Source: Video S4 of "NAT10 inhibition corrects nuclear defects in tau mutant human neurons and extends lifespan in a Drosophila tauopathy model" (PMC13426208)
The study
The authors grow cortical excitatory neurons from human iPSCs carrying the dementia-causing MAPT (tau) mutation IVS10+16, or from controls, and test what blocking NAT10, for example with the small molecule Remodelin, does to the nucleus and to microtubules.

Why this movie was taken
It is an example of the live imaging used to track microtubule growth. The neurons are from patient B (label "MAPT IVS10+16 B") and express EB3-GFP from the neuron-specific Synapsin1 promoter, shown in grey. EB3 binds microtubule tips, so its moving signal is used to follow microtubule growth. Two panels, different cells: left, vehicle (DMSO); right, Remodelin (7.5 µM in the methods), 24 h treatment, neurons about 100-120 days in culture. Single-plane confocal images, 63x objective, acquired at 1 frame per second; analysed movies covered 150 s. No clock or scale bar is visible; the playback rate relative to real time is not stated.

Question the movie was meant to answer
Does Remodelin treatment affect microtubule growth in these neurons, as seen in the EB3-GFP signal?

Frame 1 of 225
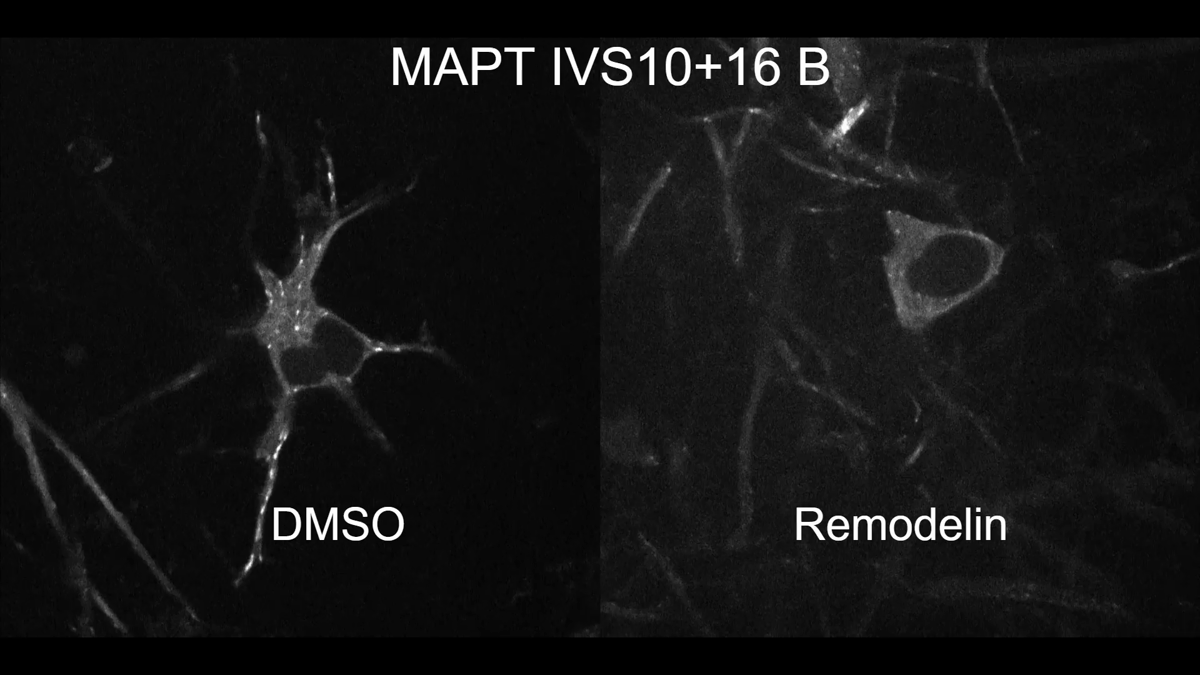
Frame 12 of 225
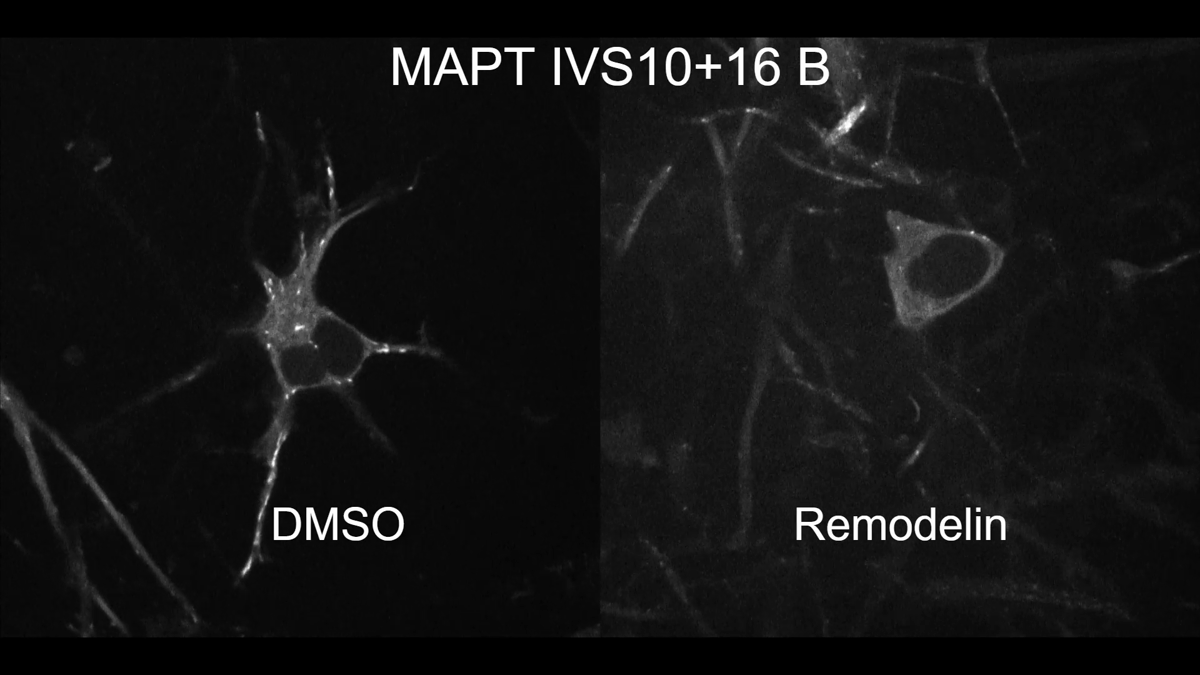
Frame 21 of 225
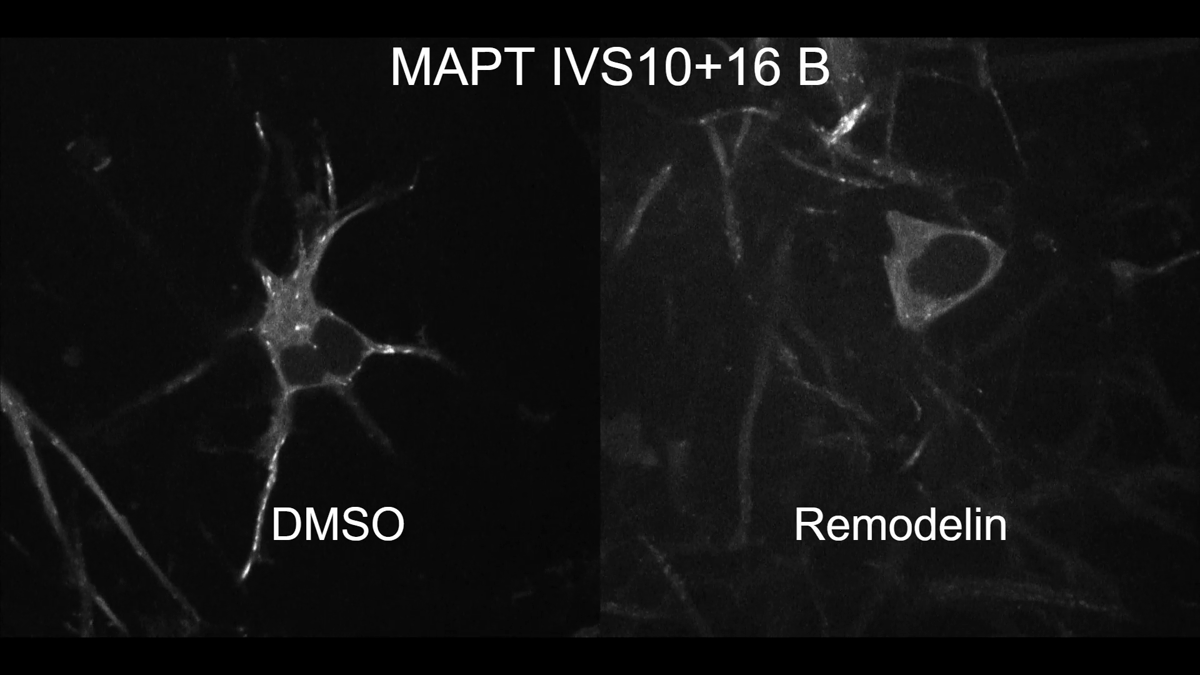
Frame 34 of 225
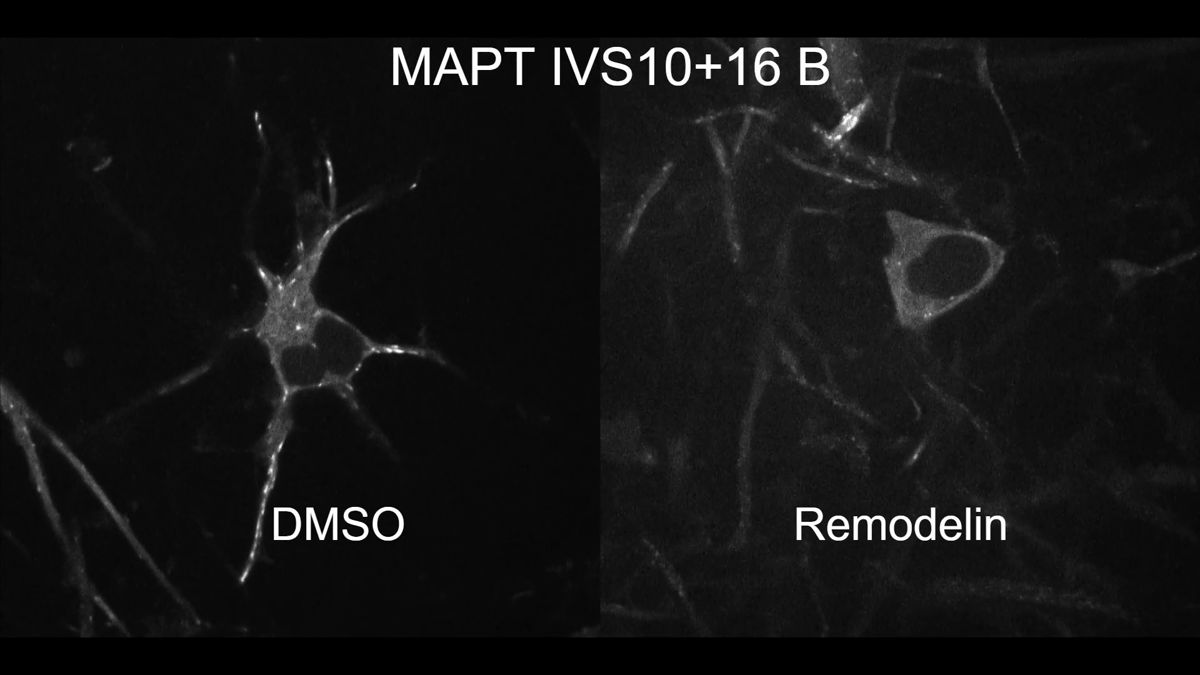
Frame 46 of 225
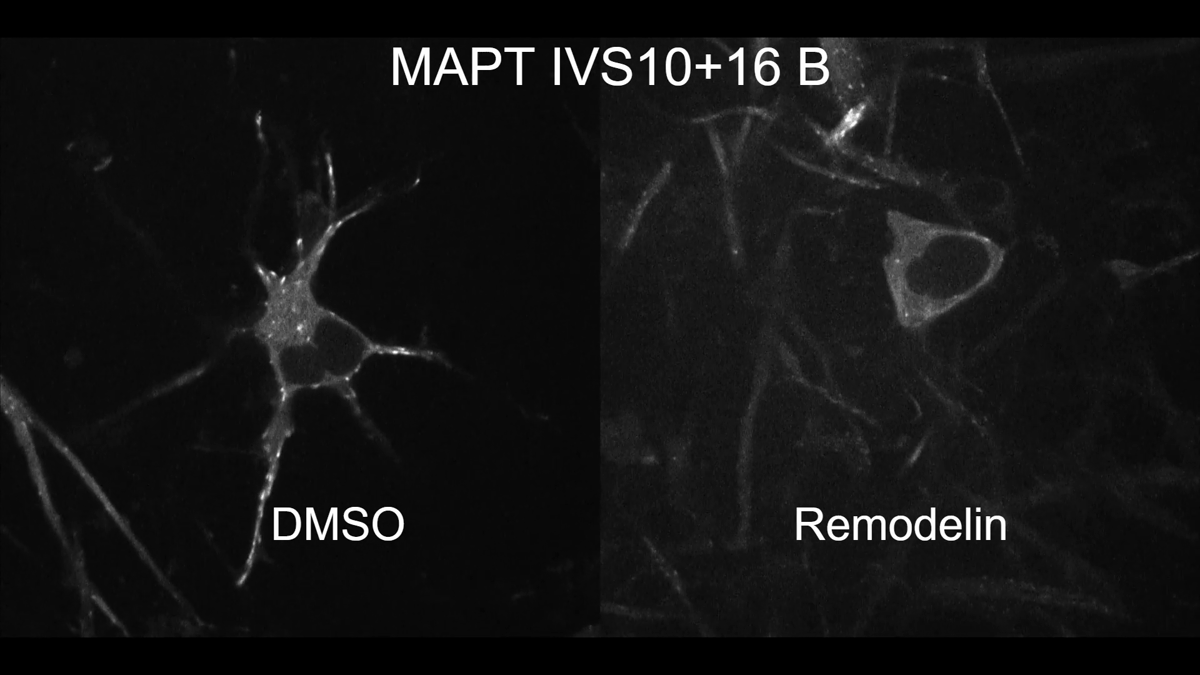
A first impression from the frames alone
A fixed EB3 core repeatedly releases growing microtubule ends in a neuron cultured 100-120 days. Frames: the core holds its place throughout. Ends were followed from its side to the indentation (54-67), to the near nuclear rim (91-129) and twice in succession along the upper rim (121-166, 144-184). Established knowledge: centrosomal nucleation usually declines as neurons mature, and the Golgi can be a comet source in other neurons. Inference: this cell may keep, or have regained, an active somatic organising site. No marker identifies the core, and regrowth of shrunken microtubules would look the same.

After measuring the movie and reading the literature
A fixed hub launches microtubules in one neuron
In one vehicle-treated human tau-mutant neuron, a small spot beside the dented nucleus stays put for 150 seconds while growing microtubule ends leave it in several directions and almost none are tracked growing into it, as a local organising centre would look, although what the spot is was not tested.

What could not be tested comes first: no marker identifies the spot, there is one focal plane, and only one cell shows the effect clearly (1 of 9 somata in 4 movies). The first reader's own refutation test is mixed. Comet starts are not uniquely frequent at the spot: 16, 12 and 31 of 93 distant control points match it at three detection thresholds. What is unique is net outflow.

A growing microtubule carries EB3 at its tip, so the place where comets appear shows where microtubules begin or resume growth. In the vehicle-treated patient B neuron a bright spot lies in the cytoplasm at the mouth of the nuclear indentation. Its peak stays within about 1.5 pixels over 150 unique images, and its brightness rises and falls while the cytoplasm is constant. Tracks start there far more often than they end: 15/2, 12/1 and 10/1 at the three thresholds. Its net outflow exceeds all 93 distant control points each time, and tracking the reversed movie flips the direction. A tracking-free radial-flow score agrees: about 0.16-0.17 at the spot, at most 0.087 at distant points, positive in every third, and absent when time is shuffled. The events named by the first reader are visible or recovered.

I conclude, at about 70%, that this one cell has a somatic organising site, most likely its centrosome, with adjacent Golgi next. Seen: a fixed spot with net outflow. Untested: nucleation, identity and cause. Regrowth of anchored microtubules would look the same, and projection into the plane remains possible. Nothing supports 'regained' activity, or dependence on tau or age.

It does not clearly repeat. The patient A vehicle cell has a fixed spot beside a nuclear fold with weak flow, but only 2 starts and 1 end at the standard threshold. Two Remodelin somata have flow maxima of 0.119 and 0.125 with no detected fixed spot, which limits how specific the score is between cells.

Figure 6A appears to show this cell and its spot beneath tracks coloured by duration; the paper measures duration only. Figure S5 is too coarse to help, and the other supplement is blots. The nearest paper in system, PMC6335264, tracks EB3 in the same lines and, in passages read, names no source. Radial or repeated comets from marked Golgi are known in injured peripheral and fly neurons, while centrosomal activity is reported to decline in maturing mouse neurons. What remains new is the setting, in a single cell.

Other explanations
1. Regrowth of shortened microtubules anchored at the spot, without new nucleation: about 35% as a main contributor; compatible with an organising site. PMC7394546 states the same ambiguity.
2. Projection: ends rising into the focal plane beside the nucleus near a bright structure: about 15%. For: single plane, and outflow maxima without a detected fixed spot in two other somata. Against: several directions from one point in each third.
3. Immobile EB3 deposit that ends merely pass: about 10%. For: gross starts are not uniquely high. Against: net 10-13 outward at 15/2, 12/1, 10/1, unlike passers; core brightness changes while cytoplasm is constant.
4. Artefact: under 3%. Duplicates removed; core steady; shuffled time null; direction flips when tracking the reversed movie. Subtracting the median may hide ends within a few px of the core, equally for arrivals and departures.
5. Immature cell in an old culture, as a reason for activity: about 40%, untested; culture age is not cell age.
6. Tau or CAMSAP2 condensate: about 4%; nothing here points to it (PMC9239687 summary only).

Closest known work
Nearest in system: PMC6335264 (opened at passages): same group and MAPT lines, GFP-EB3 at 100-120 DIV; somatic tracks, with nuclear projection in 15 of 26 FTD neurons. Passages read name no source site; its figures and videos were not viewed, so the same spot may be visible there.
Nearest in phenomenon: PMC12590029 (opened at passages): radial EB3 comets from marked Golgi in dissociated DRG neurons 36 h after injury (13 cells); peripheral and injured.
PMC7394546 (opened at passages): repeated comets from marked somatic Golgi in Drosophila neurons, with cold-warm test.
PMC4947180 (opened at passages): centrosomal nucleation declines as mouse hippocampal neurons mature.
PMC3271965 (opened at passages): comets do not cluster at the centriole in Drosophila neurons.
PMC9508486 (summary only): differentiated neurons' centrosomes lack nucleation.
Left as new: only the setting, one unmarked point source in one human cortical tau-mutant neuron at about 100-120 days.

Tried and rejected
Gross start counts as proof: rejected, 12-31 of 93 controls match the core. Patient A as a replicate: rejected, track test 2/1 at standard threshold. Genotype or drug comparison: rejected, one movie per line. Automatic fixed-spot finding elsewhere often picked edges or bundles and missed the visible patient A spot, so '0 of 8' rests partly on eye and on flow maps. NAT10/MTOC search gave mainly muscle and other non-neuronal papers. No scale bar: median speed left as 0.65 px/s.

